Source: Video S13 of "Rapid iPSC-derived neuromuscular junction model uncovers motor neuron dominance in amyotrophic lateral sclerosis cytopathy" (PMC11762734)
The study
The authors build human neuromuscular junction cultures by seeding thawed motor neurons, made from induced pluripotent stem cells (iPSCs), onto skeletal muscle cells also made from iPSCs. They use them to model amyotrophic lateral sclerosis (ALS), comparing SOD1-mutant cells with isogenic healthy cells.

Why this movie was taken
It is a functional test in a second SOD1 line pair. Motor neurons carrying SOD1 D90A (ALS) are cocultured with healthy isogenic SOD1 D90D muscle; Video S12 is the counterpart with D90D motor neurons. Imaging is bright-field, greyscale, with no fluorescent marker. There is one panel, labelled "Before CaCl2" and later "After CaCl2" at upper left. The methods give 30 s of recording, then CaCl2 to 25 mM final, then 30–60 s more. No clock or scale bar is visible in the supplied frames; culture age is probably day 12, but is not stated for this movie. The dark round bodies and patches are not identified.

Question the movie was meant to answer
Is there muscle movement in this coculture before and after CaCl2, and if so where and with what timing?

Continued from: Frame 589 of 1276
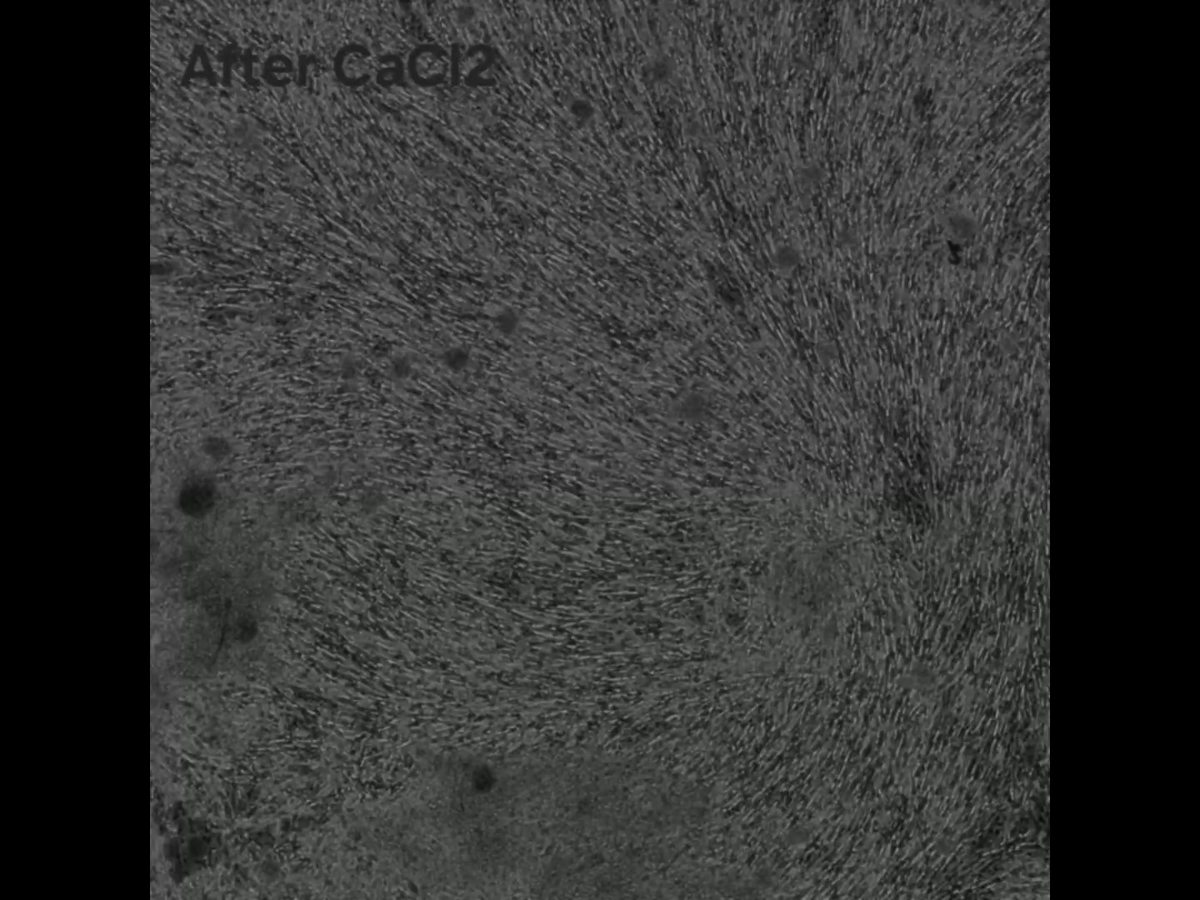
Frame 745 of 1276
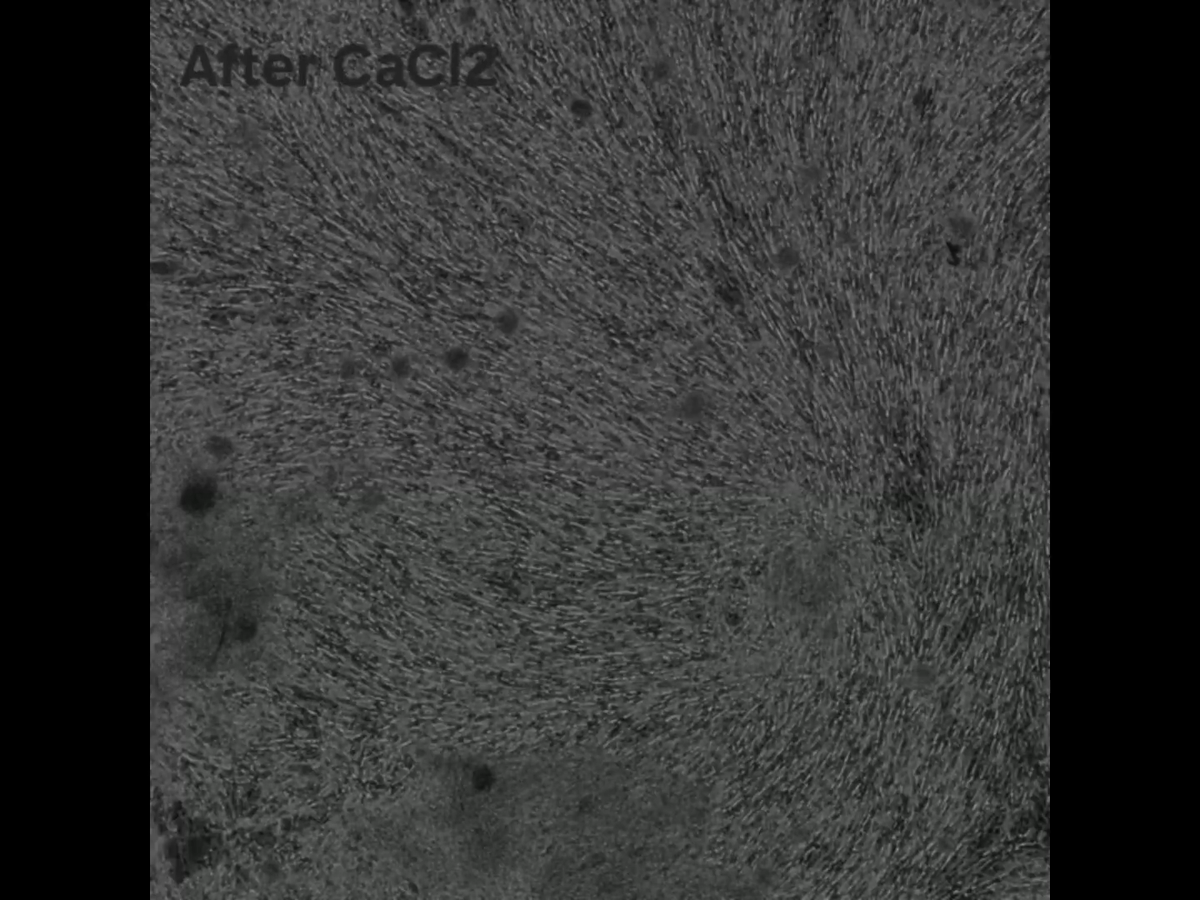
A local group of muscle fibres now begins a slow, sustained pull in high calcium, while most of the sheet stays nearly still. The fibres just above the large dark patch slide inward by about half of one per cent of the width of the view, and the two dark bodies beside that patch are carried the same way by a smaller amount. The movement runs mostly along the local fibre axis, and the row of dark bodies farther in holds its place. Fibres between are therefore squeezed closer while those nearer the edge are drawn out. That pattern fits fibres shortening locally and pulling on their neighbours; a push from outside the view should not stretch the cells it meets first.

The pull builds smoothly with no recoil, so it is a slow contracture and not a twitch. A few other fibre bundles shift less. Calcium-evoked acetylcholine release could set this off, but so could calcium entering the muscle directly or altered adhesion, and nothing here separates them. Compared with the violent, tearing contraction of the D90D counterpart (Video S12), the response is weak and confined.

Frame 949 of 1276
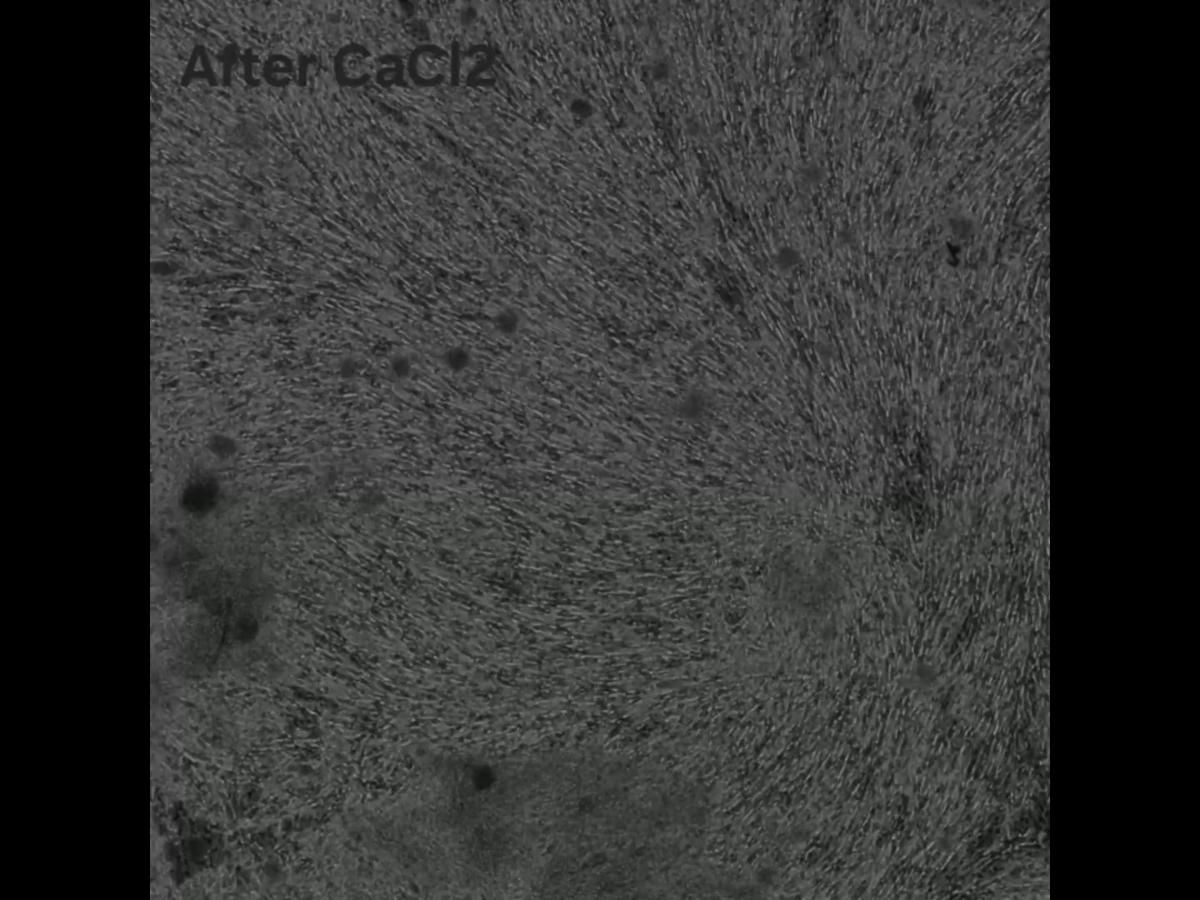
The local fibre pull above the large dark patch continues and then stops. Its fibres slide about another 0.3 per cent of the width of the view inward, slowing until they come to rest at about frame 890, and the two bodies beside the patch ride a little farther with them. In all, these fibres have moved nearly one per cent of the view since the label appeared, mostly along their own axis, while the row of dark bodies in the open sheet has stayed put. The tissue between has shortened by several per cent. Fibres at the very edge, which moved first, have already stopped.

About a tenth of the view has now shifted by more than a fifth of one per cent, in scattered bundles, whereas nothing moved this far in the baseline. Separate bundles moving by different amounts suit individual myotubes tensing better than the whole sheet drifting. No twitch appears, so the response is a slow rise to a held tension.

It remains far weaker than in the D90D counterpart (Video S12). The D90A neurons may drive only a few fibres, or a few fibres may respond to calcium directly; blocking acetylcholine receptors would be needed to tell.

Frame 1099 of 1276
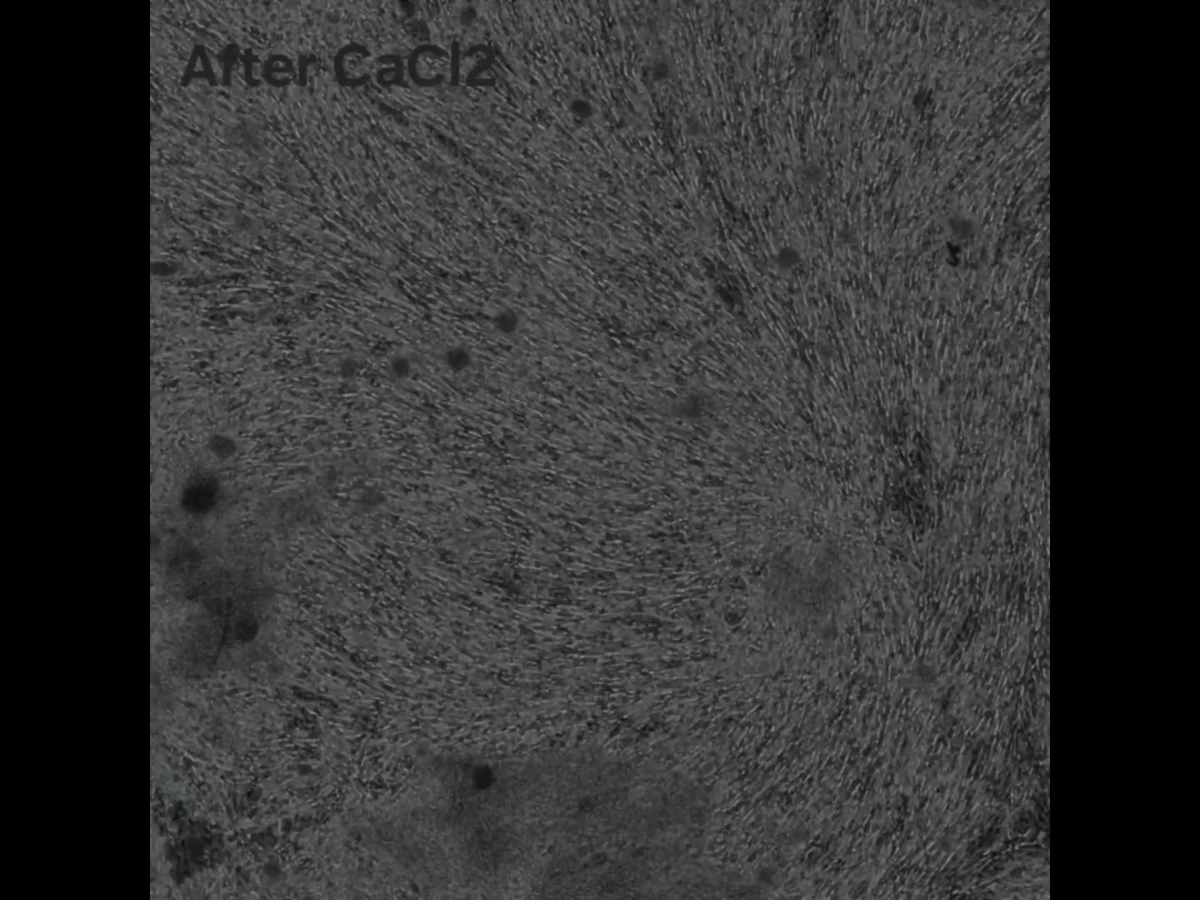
The fibres that pulled together above the large dark patch now hold most of their shortening and begin to give a little of it back. Over these 150 frames they slip back by roughly a thousandth of the width of the view, along the path they came, while the dark bodies beside and within the patch stay put. A slight return after a plateau fits muscle tension starting to decay, and is harder to explain by loose bodies drifting in the medium, since it is the fibres that return. Elastic recoil or slow optical settling could also contribute.

Elsewhere the sheet is quiet, with no twitch and no new contracture. In high calcium the response has thus been a single, slow, local episode. Nothing here says whether acetylcholine from the D90A motor neurons or calcium acting on the muscle itself maintains it.

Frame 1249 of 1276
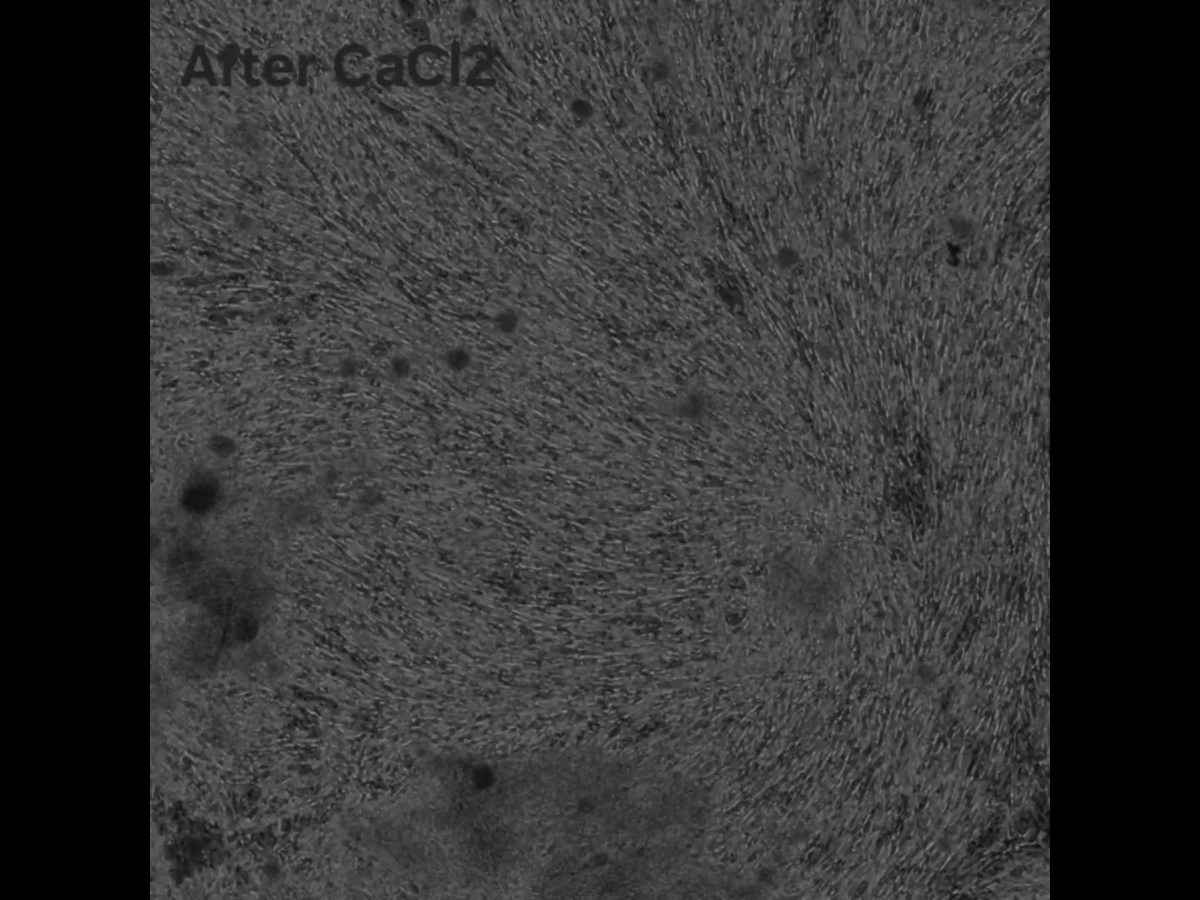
The local fibre group keeps relaxing slowly, almost to the end of the recording, by about another thousandth of the width of the view. It has now given back roughly a sixth to two fifths of its movement, depending on the fibres followed. The bodies beside and within the dark patches hold their positions, and no twitch appears anywhere in the sheet.

Across the record, the healthy muscle showed no contraction before CaCl2. After it, a few fibre bundles shortened slowly, held and partly relaxed, with the clearest one above the large dark patch, and the sheet stayed continuous. The fast, large changes during the addition were probably optical.

The D90D counterpart (Video S12) contracts across the view within about 200 frames of its disturbance and tears holes in the sheet. D90A motor neurons are therefore associated with a much weaker response in the same kind of muscle, as expected if they rarely fire or their junctions transmit poorly. One culture of each kind cannot rule out differences in dose, mixing or attachment, and without receptor block the small movement cannot be called synaptic.

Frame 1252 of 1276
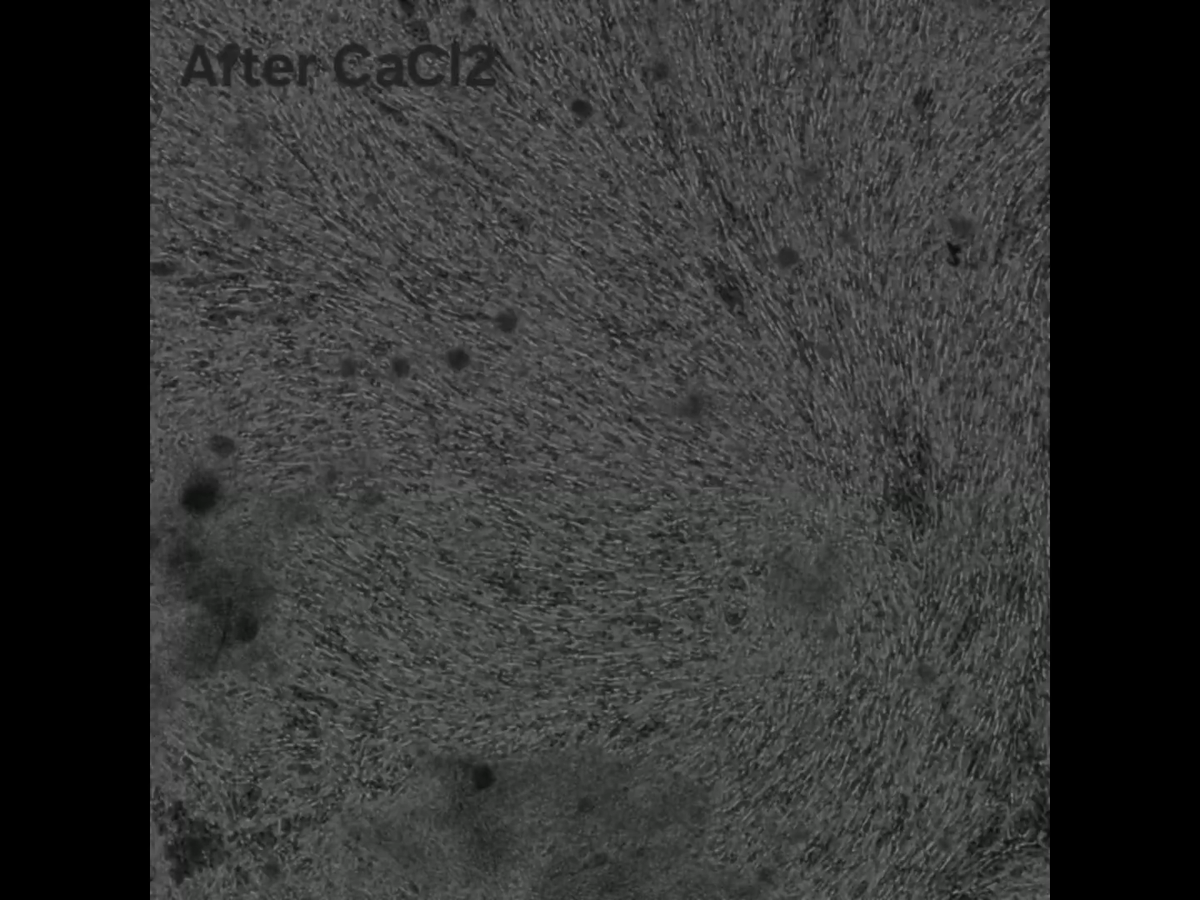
The muscle sheet does not visibly move over these three frames, still in high calcium. The row of dark bodies in the open sheet keeps its spacing, and the fibres around it keep their position and direction. The slight differences in cell texture have no shared pull along the fibres, so they are no more than flicker.

Because the frames are nearly consecutive, a twitch in progress should have shown as bodies moving out or back along the local fibre axis, so none large enough to move the sheet was under way at this moment. The slow relaxation seen earlier is too gradual to show in a window that is probably only about a tenth of a second. The reading is unchanged: a weak, local and slow contraction after CaCl2, with its trigger, nerve or direct calcium action, unidentified.

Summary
The culture pairs D90A motor neurons with healthy D90D muscle. If a neuron fires, calcium entering its terminals releases acetylcholine, which depolarises the muscle fibre and makes it shorten. Added calcium should raise release per spike but need not make neurons fire, and in other neurons it lowers intrinsic excitability (PMC8163501).

Through the baseline (frames 61 to about 352; label until about 300), the aligned cells, probably mostly myotubes, showed no twitch. From frame 358 to about 430, arcs, bands and an opaque edge crossed the sheet while the cells moved little, so this was probably CaCl2 addition bending the light. The "After" label appears at about frame 490. From about frame 560–600, fibres above the large dark patch slid slowly inward, nearly one per cent of the width of the view, stopped at about frame 890 and then partly slid back. Two nearby bodies were carried with them. Other bundles moved less, and the sheet stayed continuous.

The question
Before CaCl2 there is no visible muscle movement, only a very slight creep beside the large dark patch. After CaCl2 there is a weak, local movement: clearest above the large dark patch, starting some 200 frames after the addition begins, lasting about 300 frames, then held and partly relaxed. It is a single slow pull with no twitches or rhythm. Frames 358–430 could hide a small twitch.

In the D90D counterpart (Video S12), the baseline is equally quiet, but the muscle contracts across the view and tears holes within about 220 frames of the addition beginning. This muscle can therefore contract in the test, and the D90A coculture responds far less. That fits weak drive from D90A neurons, but it is one culture of each, and neither movie separates nerve-driven contraction from calcium acting on muscle directly.

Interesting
1. Fibres above the large dark patch pull inward along their own axis, squeezing the cells ahead and stretching those behind, then partly return. They could be the few myotubes with working junctions, fibres contracting to calcium directly, or cells shifting as adhesion changes. Confidence is high for the movement, moderate for active shortening, low for the trigger. Test with acetylcholine-receptor block, a sodium-channel blocker, a myosin inhibitor and muscle without neurons.

2. D90D and D90A cocultures differ in size of response far more than in when it begins. Weak D90A transmission would do this, but so would stronger attachment or less effective mixing. Confidence is high for the difference between these two movies, low for its cause. Test with replicate wells, direct electrical stimulation of the muscle, and calcium imaging of both cell types.

3. The muscle cells form curved domains that meet in fans. In myoblast sheets elsewhere, cells converge and pile up at some misaligned junctions (PMC10019763). Opposing axes here might cancel small pulls and hide contraction. Confidence is high for the pattern, low for the effect. Test by mapping orientation, measuring traction and culturing on grooves. The dark patch where domains converge is not evidence for this, because it comes and goes with the light within three frames.

